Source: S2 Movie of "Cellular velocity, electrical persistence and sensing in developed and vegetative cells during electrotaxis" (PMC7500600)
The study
The authors place Dictyostelium discoideum amoebae in a microfluidic channel, apply a DC electric field (7 V/cm in the paper's experiments), and follow how the cells move and how their actin is arranged. A slow flow of phosphate buffer washes away molecules the cells secrete.

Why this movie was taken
It is part of the description of single cells in a field whose polarity is switched. The cells are AX2 background, starved for 5 hours with cAMP pulses. Green is LimE-GFP, the paper's live marker for F-actin. There is one panel. The arrow labelled E shows the field direction: to the right at the start, to the left after the polarity is reversed at about 5 min. Frames are 10 s apart, 60 frames; the printed clock (hours:minutes:seconds) runs from 00:00:00 to 00:09:50. Scale bar 25 µm.

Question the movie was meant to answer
Where is F-actin within each cell, and what, if anything, happens to its distribution and to the cell's shape and movement when the field polarity is changed?

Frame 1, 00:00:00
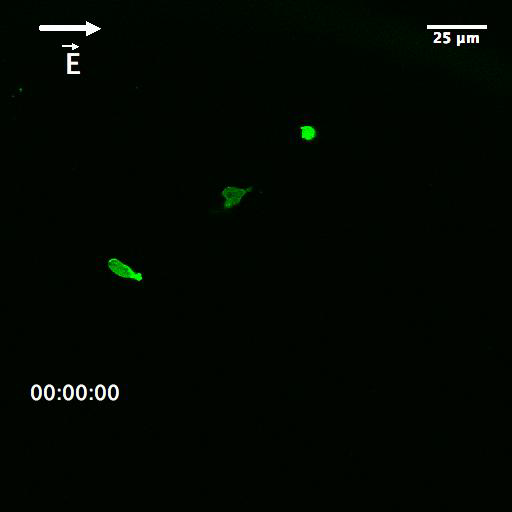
These are starved, aggregation-competent *Dictyostelium* amoebae, which crawl by assembling branched actin into pseudopods at the front while myosin II contracts the cortex at the sides and rear. Five hours of cAMP pulsing normally makes such cells elongated and stably polarised. LimE-GFP binds F-actin, but its unbound pool also fills the cytosol, so local enrichment matters more than overall brightness. In other work, starved cells in a DC field migrate toward the cathode [PMC6679393], the way the arrow points, by a sensing mechanism still not settled. The buffer flow removes secreted cAMP, so cells should not simply follow one another. Reversing the field asks whether a polarised cell turns its existing front or builds a new one at its old rear.

Three cells are in different states now. The lower cell is polarised, about 16 µm long, with LimE concentrated in a narrow knob at its cathode-facing end and a thin cortical rim around the broad opposite end. The knob could be a leading pseudopod or a contracted tail; only movement will decide. The middle cell is dimmer and irregular, with a thin projection toward the cathode side. The third is compact and rounded, about 8 µm across and bright throughout, with one tiny projection on its anode side but no clear front; it may be poorly attached.

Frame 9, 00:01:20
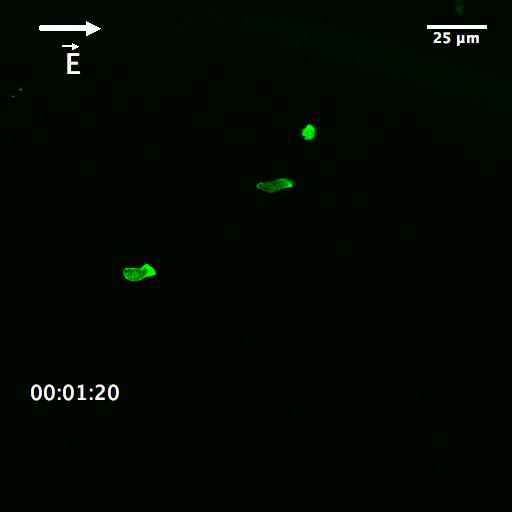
Two cells are now crawling toward the cathode, driven by successive bursts of actin assembly at the cathode-facing end. The lower cell's body advances about 6–7 µm (roughly 5 µm/min) with its LimE-rich end ahead, so the ambiguous knob marked the front, not the tail. That front is not one lasting structure: the knob broadens, narrows to a spike by 30–40 s, then gives way to a fresh, broad F-actin-rich pseudopod angled to one side, bending the cell's axis closer to the field. The cell is probably steering by replacing pseudopods within an existing front.

The middle cell polarises and covers about 17 µm (13 µm/min). Its thin cathode-side projection fills with LimE at 10 s, becomes a broad lobe rimmed with F-actin at 20 s, and forks by 30–40 s. LimE then fades as the front smooths and a thin tail appears, and returns at the front by 1:20. Its brief small, dim profile at 70 s may mean it partly left the focal plane.

The round cell forms and loses small LimE-rich points at different parts of its edge but stays put despite the flow, so it is probably attached and making actin protrusions, but not migrating.

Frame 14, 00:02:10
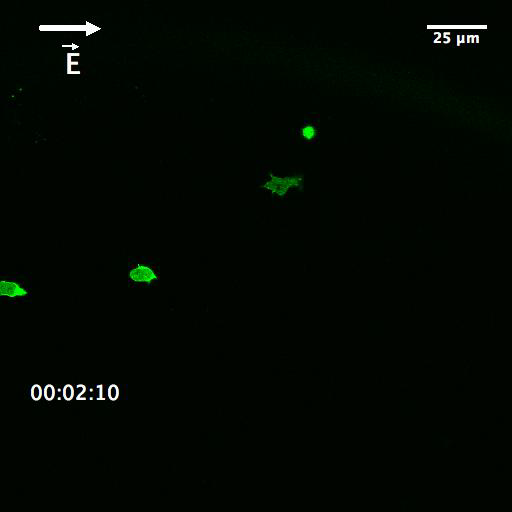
Under a steady field, both tracked cells nearly stall, so a cathode-facing front is not kept continuously active. In the lower cell, the F-actin-rich pseudopod splits into two lobes by 1:30. A single tapered, LimE-rich tip toward the cathode replaces them at 1:50, and by 2:00 the cell is a smooth oval with only slight enrichment there. Its leading edge gains almost nothing while the rear comes in about 3 µm, shortening the cell from roughly 14 to 12 µm, probably because rear contraction outlasts protrusion. Small points at 2:10, including one toward the cathode, may begin another attempt.

The middle cell loses its frontal LimE enrichment by 1:30 and shows a bright tail spot at 1:40. Patches line its side at 1:50, when a faint isolated point also lies ahead of the body. LimE returns briefly at its cathode-facing corner at 2:00, then the cell is ragged, with several projections and an advance of only about 3 µm. Its polarity has weakened; some spikes could be retraction fibres.

A fourth cell's LimE-rich tip enters from the anode side at 1:30. Its front is spiky at 2:00 and a single cone at 2:10, its tip advancing about 8 µm in the last 20 s. The round cell remains in place.

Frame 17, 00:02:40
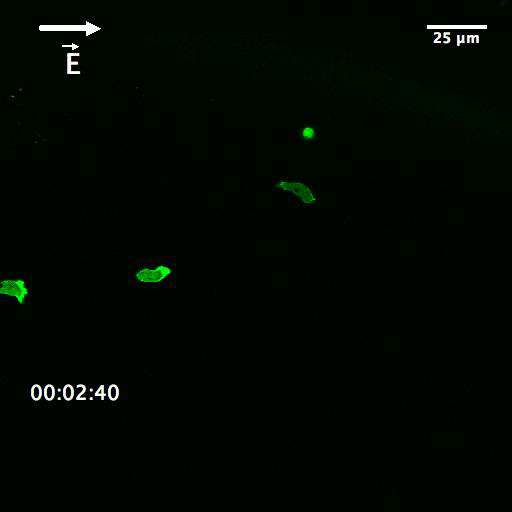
The stall ends as both tracked cells make new actin bursts at their cathode-facing ends. In the lower cell, the small cathode-side point seen at 2:10 becomes a LimE-rich knob angled to one side by 2:20. A front pointing along the field replaces it at 2:30, then a broad pseudopod angled to the other side at 2:40. The front gains about 6 µm and the rear about 3 µm, so the cell lengthens again to about 14 µm: protrusion now leads contraction.

The middle cell gathers F-actin into a ruffled fan at 2:20 and a compact, sideways-turned cap at 2:30. By 2:40 only a thin cortical rim and a faint rear patch remain, yet the cell is smooth, elongated and bent along that turn, so its polarity outlasts the burst.

The fourth cell loses its cone, then rebuilds a wide, multi-pointed front with no net advance. These unsynchronised bursts suggest cell-intrinsic timing, probably from an excitable actin network, with the field biasing location. The round cell stays put.

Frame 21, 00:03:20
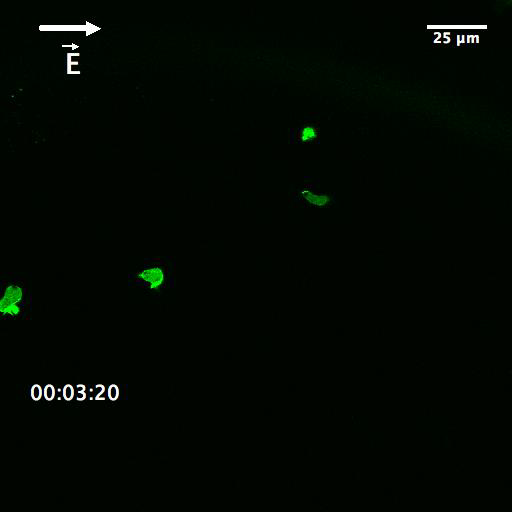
The field still points the same way, yet two cells build pseudopods off its axis, so any bias on where actin assembles is loose. In the lower cell, the LimE-rich front angled to one side narrows to a point by 3:00. By 3:10 it is gone and a spiky projection has grown from the opposite flank. At 3:20 F-actin lines the cathode-facing edge and that flank, while the rear tapers. Starved cells often alternate pseudopods left and right [PMC7877599], so this switch may be intrinsic. It costs progress: the front loses about 3 µm.

The fourth cell abandons its cathode-facing front. LimE collects on its flank at 2:50, then in a lobe pointing sideways and toward the anode, partly out of view. At 3:20 F-actin gathers in a spiky patch on that lobe, while the old front rounds up.

The middle cell advances about 8 µm (12 µm/min) with little frontal LimE and a bright spot at its tail. It shortens as the rear catches up, probably by myosin II contraction.

The round cell pushes out small LimE-rich lobes again by 3:20; it may be starting to spread.

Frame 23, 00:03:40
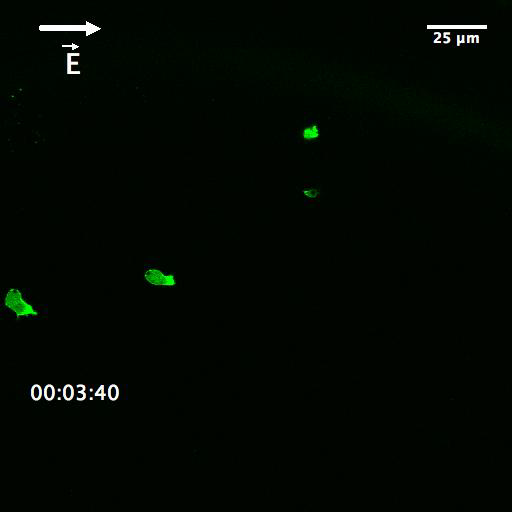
Two cells rebuild cathode-directed fronts, so the off-axis pseudopods of the last interval did not set a lasting new direction. In the lower cell, the F-actin-rich edge bursts into a forked projection by 3:30, its tip gaining about 5 µm toward the cathode while the tapered tail rounds up. By 3:40 the fork has become one blunt LimE-rich lobe with no further gain, so advance is again pulsed.

The fourth cell keeps its sideways lobe but turns it: F-actin shifts to the lobe's cathode-facing side by 3:30, then the lobe extends as an oblique cone, its tip gaining about 7 µm. The old front is now a smooth, thin-rimmed rear, so the cell converted a flank into a front, probably by the field biasing actin growth within the lobe.

The middle cell's profile halves to about 7 µm, dim with a cortical ring. It may have retracted or partly detached from the focal plane, as suspected at 70 s. The round cell keeps remodelling small LimE-rich projections but barely moves.

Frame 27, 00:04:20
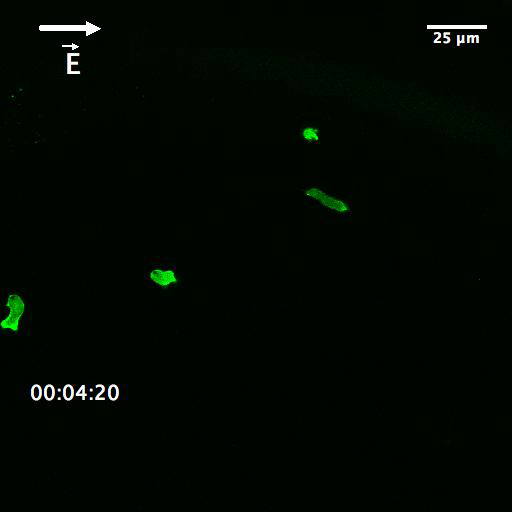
The cells keep replacing their fronts, and the fourth cell turns away from the cathode before any reversal. Its oblique cone collapses into spikes by 3:50, some probably retraction fibres. Two LimE-rich lobes then compete at 4:00: the cathode-side one is lost, while the other extends sideways and toward the anode, blurred at its tip at 4:10 and fanning out by 4:20. The cathode-facing lobe lost this competition with the field unchanged, so a turn this way does not need a reversal to explain it.

The lower cell's frontal burst decays to tiny spikes by 4:00, then restarts at the same end, angled to one side. The rear advances 2–3 µm but the tip under 1 µm, so polarity persists without much progress.

The middle cell stays small until 4:00, with only faint, blurred signal toward the cathode, then reappears 19 µm long. At 4:10 two F-actin spots lie ahead of its body, and by 4:20 the body reaches the farther one. This favours a front arching above the focal plane and touching down, so the earlier shrinkage was probably lost contact rather than true retraction. The round cell remains in place.

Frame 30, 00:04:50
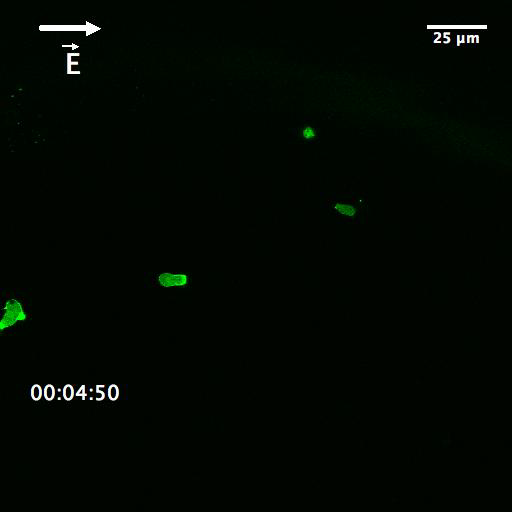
Just before the reversal, the cells still form most actin bursts on the cathode side, but the fourth cell is undecided. Its anode-directed fan shrinks by 4:30 and a narrower LimE-rich projection replaces it at 4:40. At 4:50 a second F-actin-rich knob grows from its cathode-facing flank while the first persists, so two fronts are again competing, with no winner yet.

The lower cell forms its clearest front along the field axis: its ragged edge becomes a blunt, LimE-filled pseudopod by 4:40, the tip gaining about 4–5 µm. A small F-actin spot stands off its flank at 4:30 only, probably a side extension meeting the focal plane at its tip. At 4:50 the front stops and LimE is left mainly along the edges, while the rear comes in, probably as the inner network disassembles.

The middle cell's rear advances about 12 µm but its front only 3 µm, halving its length, with one brief F-actin patch at the front at 4:40. Faint spots again appear ahead of the body at 4:30 and 4:50, supporting intermittent front contact.

The round cell withdraws its lobes and rounds up, so the suggestion that it was spreading is weakened.

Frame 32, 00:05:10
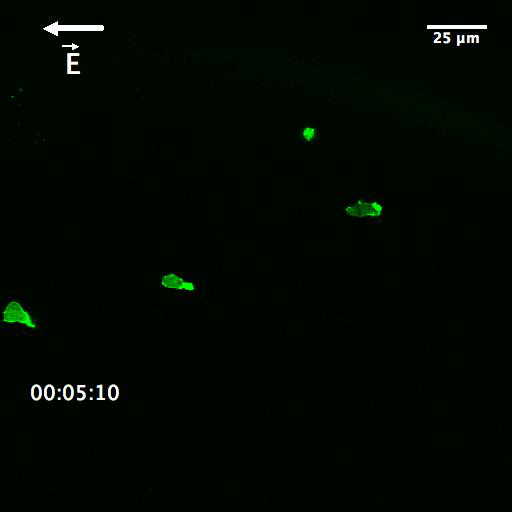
The field has reversed (the arrow flips between 4:50 and 5:00), yet all three migrating cells keep building fronts toward the old cathode, now the anode. Assembly there is renewed as well as carried over. The lower cell's blunt pseudopod has collapsed to a small spike by 5:00, but by 5:10 a narrow, LimE-filled pseudopod has grown from the same end, slightly to one side, advancing the tip about 3 µm.

The middle cell's front advances about 8 µm by 5:00 with only a thin cortical rim, then gains a bright F-actin cap by 5:10. Its body also reaches the spot that lay ahead of it, again fitting intermittent front contact.

The fourth cell resolves its competition: the other lobe withdraws while the knob begun before reversal extends as a cone.

The old ends thus remain favoured for at least 10–20 s, probably because established front–rear polarity outlasts the electrical cue. No LimE-rich front has yet formed at an old rear. The round cell stays put.

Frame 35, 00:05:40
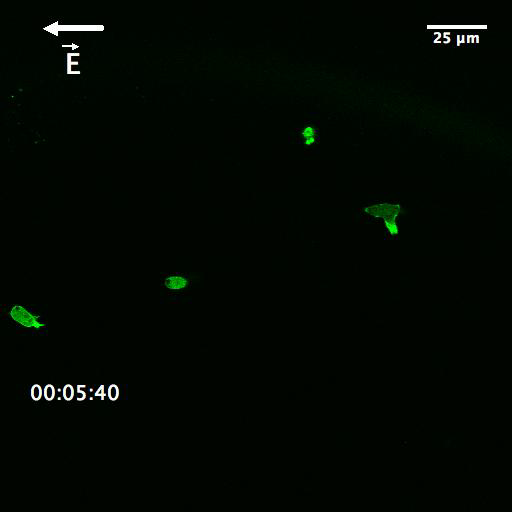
About 40–50 s after reversal, the three migrating cells have diverged, but none has built a LimE-rich front at its old rear.

The middle cell keeps its polarity while turning its front. Its tip advances about 7 µm toward the anode by 5:20 and then stalls. F-actin patches line the adjoining flank at 5:30, and by 5:40 they have become a pseudopod roughly 6–7 µm long, nearly perpendicular to the field, while the tapered rear follows. This could begin a U-turn, which other work describes in single cells after reversal [PMC8942472], but similar off-axis fronts formed before reversal.

The lower cell's front gains about 2 µm, then its sharp outline draws back about 5 µm by 5:30, leaving a smooth oval without clear LimE polarity in focus. A very faint blur lies beyond the old front at 5:40, so part of the front may have lifted off rather than been lost. The cell also rounded up around 2:00 under the steady field.

The fourth cell's spiky tip collapses to a blunt cap, then sprouts a forked projection from the same end, supporting persistent polarity.

The round cell grows two LimE-rich knobs sideways but stays put.

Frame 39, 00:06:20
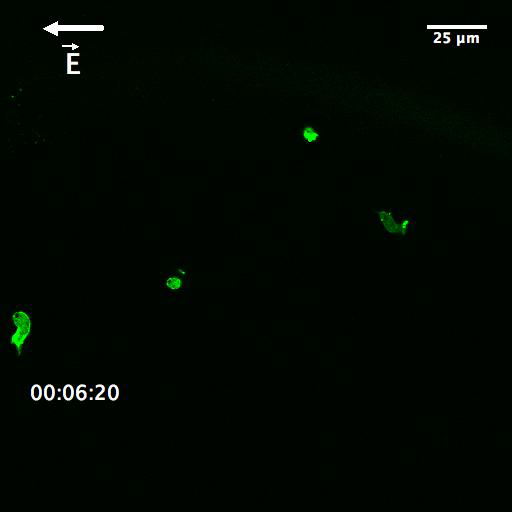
About 80–90 s after reversal, the fourth cell is turning toward the new cathode by steering its existing front, not by building one at its old rear. Its fork collapses by 5:50, leaving a smooth oval, but F-actin bursts from the same end at 6:00, now angled across the field. By 6:10 that pseudopod hooks back toward the cathode, with LimE-rich spikes along its inner edge, and by 6:20 it is broad and LimE-filled, bending the roughly 18 µm cell. The field probably favours assembly on the front's cathode-facing side, though one off-axis turn could be chance.

The middle cell briefly favours its cathode-facing side, then abandons it. Its sideways pseudopod loses LimE by 5:50 as the body flows in. At 6:00 F-actin gathers at the pseudopod's tip and on its cathode-facing edge, but both patches are gone in a dim, smooth phase at 6:10. A new F-actin-rich front then points toward the anode, weakening the U-turn reading.

The lower cell shrinks in focus from an oval to a disc about 6–7 µm across. A spot stands beyond its old front at 5:50 and another beside it at 6:20, so the front probably persists above the focal plane. The round cell only remodels its lobes.

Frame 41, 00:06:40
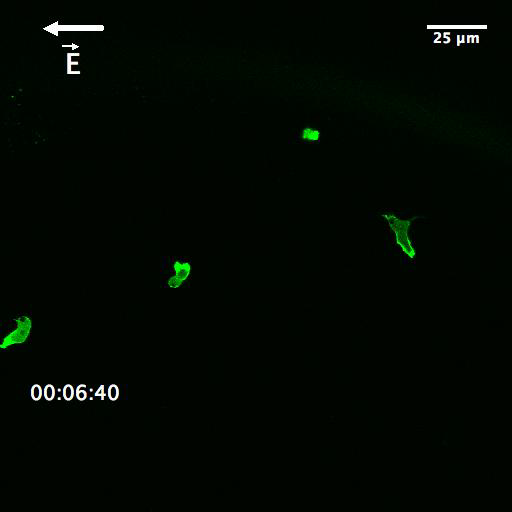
About 90–110 s after reversal, the fourth cell completes its turn by redirecting actin assembly within its existing front. Its sideways spike is gone by 6:30, and a LimE-filled pseudopod grows at least 5 µm from the cathode-facing side of that front. The pseudopod is still there at 6:40, running out of view, while the old rear remains a dim, thin-rimmed tail. This strengthens the steering interpretation.

The middle cell resolves a competition differently: its front splits into two LimE-rich arms by 6:30, then the anode-directed arm thins to a faint strand while the sideways arm wins, advancing roughly 10 µm in 20 s. The new field may disfavour the losing arm, but splitting also occurred before reversal.

The lower cell repolarises obliquely toward the anode. The spot beside its disc becomes a joined, LimE-rich lobe, and body material probably flows through the neck behind a forked front, supporting an out-of-plane extension. The round cell stays put.

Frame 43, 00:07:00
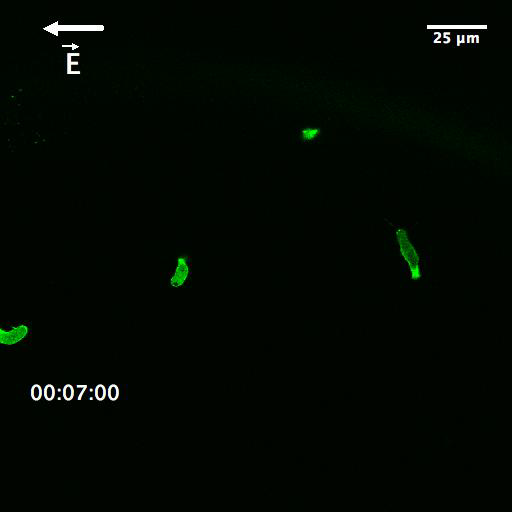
About 110–130 s after reversal, the migrating cells keep using their existing fronts, and only the fourth cell now lies along the new field. Its old rear swings 3–4 µm in behind the redirected body, with LimE strong toward the cathode at 6:50 and more even by 7:00. The front is out of view, so its progress cannot be judged.

The middle cell commits to its sideways arm. F-actin forms a broad cap at 6:50 and a compact, LimE-filled knob by 7:00, advancing about 9 µm. The losing arms withdraw into the rear, probably by myosin II contraction, leaving faint strands that look like retraction fibres. Winning the competition gives a single axis, but across the field and slightly toward the anode, so this cell shows no clear cathodal response.

The lower cell loses its neck and becomes one smooth body about 12 µm long. Its fork resolves to a single LimE-rich tip, now nearly perpendicular to the field, with only 1–2 µm gained. The round cell changes outline without moving.

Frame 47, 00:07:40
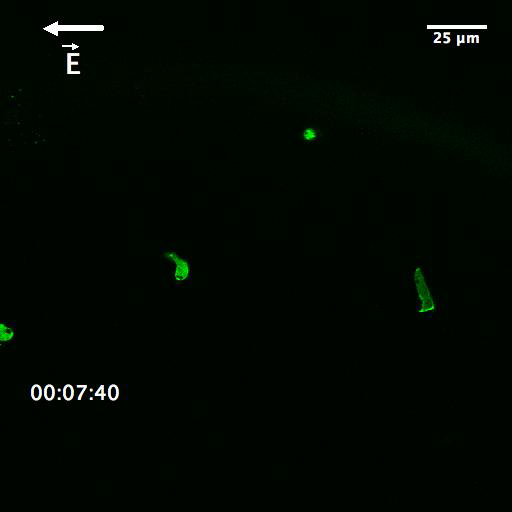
About 130–170 s after reversal, the lower cell becomes the second to turn its existing front toward the new cathode. Its LimE-rich tip buds into a small knob at 7:10 and shrinks back by 7:20. From the same end a hooked projection then grows cathode-ward, reaching about 7 µm by 7:40 but blurring at its tip, with the old rear still blunt and F-actin-poor. The field is probably biasing where the next burst lands within the front, though earlier off-axis pseudopods were often lost.

The middle cell moves across the field and slightly toward the anode at its fastest yet, about 25 µm/min. Its front gains 5–6 µm per 10 s while LimE-rich, then slows as LimE fades at 7:30. The rear keeps coming in, shortening the cell. At 7:40 a broad sheet with a thin F-actin edge spreads from the front, mostly to its cathode side, a possible first turn that needs to last before it counts as a response.

The fourth cell's rear moves about 6 µm cathode-ward, confirming sustained migration along the new field. The round cell withdraws its lobe and stays put.

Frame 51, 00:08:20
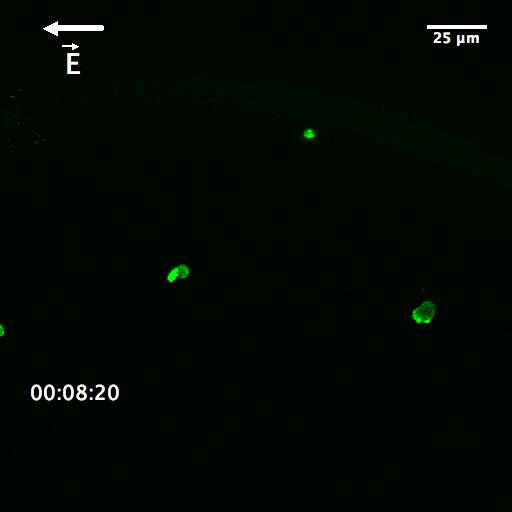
About 170–210 s after reversal, the two cells whose fronts are in view both grow actin toward the new cathode. The lower cell's hooked projection becomes a faint, out-of-focus haze at 7:50 that fades by 8:10, so it probably lifted off and then retracted, leaving an almost uniform disc about 7 µm across in focus. At 8:20 an intensely LimE-rich pseudopod about 5 µm long bursts from the disc's cathode-facing side, close to the old rear. The cell therefore did not simply keep steering one front: this comes nearest yet to reversing by building a front elsewhere, although one plane cannot show whether polarity was truly lost in between.

The middle cell gives its clearest cathodal response so far. Its broad front collapses, leaving an isolated F-actin spot ahead of the body at 7:50 and a small point at 8:00. A spiky F-actin projection then grows from the cathode-facing flank at 8:10. By 8:20 the body is round, with LimE-rich lobes there and ahead, so the new direction is not yet settled. A faint strand behind is probably a retraction fibre.

The fourth cell shows only its rear, which advances another 4 µm cathode-ward. The round cell stays put.

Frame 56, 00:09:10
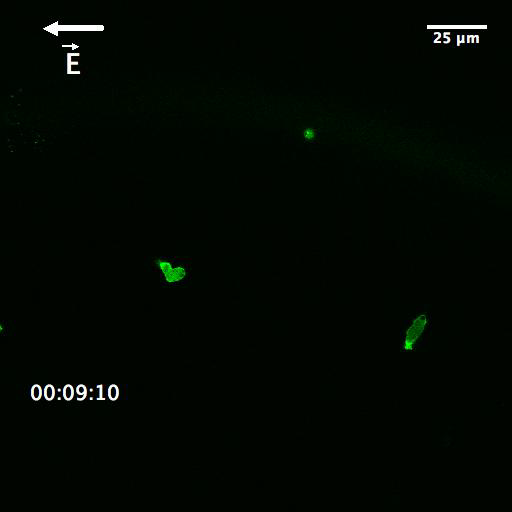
About 210–260 s after reversal, the lower cell keeps its new cathode-facing polarity by swapping one pseudopod for another. The LimE-rich pseudopod gains about 4 µm obliquely by 8:40, stalls, then shortens as the body rounds toward it. By 9:00 a second bud rises from the same cathode-facing side but angled the opposite way, and by 9:10 it is a lobe about 3 µm longer with a blurred tip, bending the cell into a V. Two successive fronts on this side strengthen the reading that it has repolarised, though the body has advanced only about 2–3 µm.

The middle cell settles into steering a single front. Its competing lobes become a two-pointed fan at 8:30, then one broad F-actin cap. LimE fades by 9:00 and a compact knob restarts at the same tip by 9:10. The tip gains about 12 µm and the rear about 6 µm, still mostly across the field but now tilted toward the cathode, so the response is partial.

The fourth cell has almost left view; the round cell dims in place.

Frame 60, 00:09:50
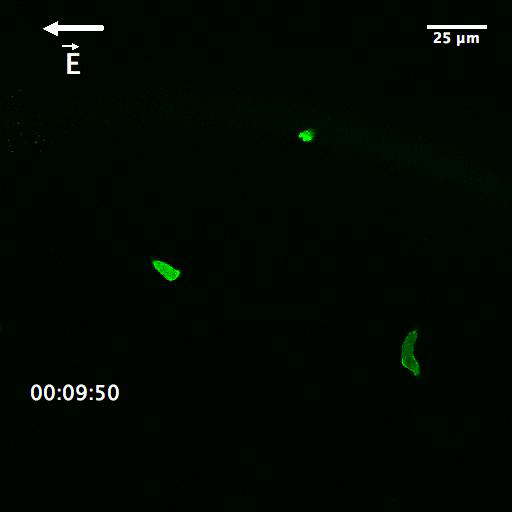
In the last 40 s, nearly 5 min after reversal, the lower cell consolidates its cathode-facing polarity while the middle cell steers away again. In the lower cell, the cathode-side lobe wins: its LimE-rich tip gains about 2 µm by 9:20 and then stalls while the body flows in behind, straightening the V into a wedge about 13 µm long by 9:50. Its axis outlasts the F-actin burst.

The middle cell sprouts a LimE-rich spike from its cathode-facing flank at 9:30, alongside a brighter front tip. The spike is gone by 9:40, and the tip bends toward the anode, advancing about 5 µm per 10 s until LimE fades and it stalls. This weakens its earlier partial response.

The round cell regrows LimE-rich lobes without migrating, and the fourth cell has left.

Overall, F-actin keeps bursting after reversal as before. Two cells end with fronts toward the new cathode, one by steering its front round and one after a phase with no clear front in focus, and the third does not. In other work complete reversal of direction took 8–10 min [PMC6679393], so five minutes and three cells cannot separate a slow field response from chance.

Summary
Starved *Dictyostelium* cells crawl by F-actin bursts at the front, followed by rear retraction. LimE enrichment at the front comes and goes over tens of seconds, while cell shape and direction often outlast a burst. Before reversal, most fronts formed toward the cathode, but not all. By 5:10 the lower cell had moved about 20 µm and the middle cell about 55 µm that way, with stalls and off-axis fronts (3:20). The fourth cell, which entered at 1:30, turned anode-ward by 4:20 with the field unchanged.

After the field flipped (between 4:50 and 5:00), all three still extended their old fronts at 5:10. The fourth cell then steered its front round (6:00–7:00) and left cathode-ward. The lower cell rounded up in the focal plane while spots and haze hinted at a raised front (5:40–6:20, 7:50), then built a cathode-facing pseudopod at 8:20 and lay along that direction by 9:50. The middle cell turned across the field, with brief cathode-facing bursts (6:00, 8:10). A round cell remodelled F-actin lobes throughout without migrating, so actin assembly alone does not ensure locomotion.

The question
F-actin is concentrated in leading pseudopods, with a thin cortical rim elsewhere and occasional tail or flank patches. The movie answers this part clearly (0:00, 5:10, 7:00). What reversal does is answered only partly. LimE did not switch ends at once: bursts continued at the old fronts (5:10). Later, one cell bent and steered its existing front (6:00–7:00), one rounded in focus and then formed a front near its old rear (7:50–8:20, 9:50), and one stayed mostly elongated but moved across the field (7:00–9:50). True loss of polarity is not established, because fronts left the focal plane.

The window is also short. In other work complete reversal of direction took 8–10 min [PMC6679393], and actin waves usually stay at the front as a cell turns [PMC8942472], as in the fourth cell here. In the paper's longer brightfield movie, the three cells followed from the reversal showed no clear net movement toward the new cathode in the first 6 min. With three migrating cells, similar turns before reversal and no unswitched or field-free control, causation is not established.

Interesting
1. The middle cell travelled about 40 µm across the field between 7:00 and 9:50, with almost no net movement along it. Persistent polarity might be balancing the new cue, or its direction might be chance or flow-influenced. The path is clear; the cause is uncertain. Test: track many cells for at least 15 min with reversed, unreversed and no field, varying flow direction.

2. F-actin spots appeared ahead of the middle cell's body (4:10, 4:50, 7:50), which later reached or came level with several of them. The lower cell showed similar spots (4:30, 5:50, 6:20) and a front that blurred away (7:40–7:50). Fronts may arch above the surface and touch down intermittently, so an apparent loss of polarity may be a front out of view. I am moderately confident, since one focal plane cannot show the arch. Test: combine confocal stacks with interference reflection or TIRF imaging.

3. Bursts were not synchronised between cells, and elongated shape survived LimE fading (2:40, 9:50). A fast excitable actin network may sit on slower front–rear polarity. In other work a pseudopod's position is remembered for about 20 s and the polarity axis for about 2 min through rear myosin [PMC7877599], which could delay a response to reversal. The separation of shape from LimE is well supported here; the mechanism is a guess. Test: image LimE with Ras or PIP3 and myosin II markers, measure burst intervals across reversal, and perturb actin or myosin.

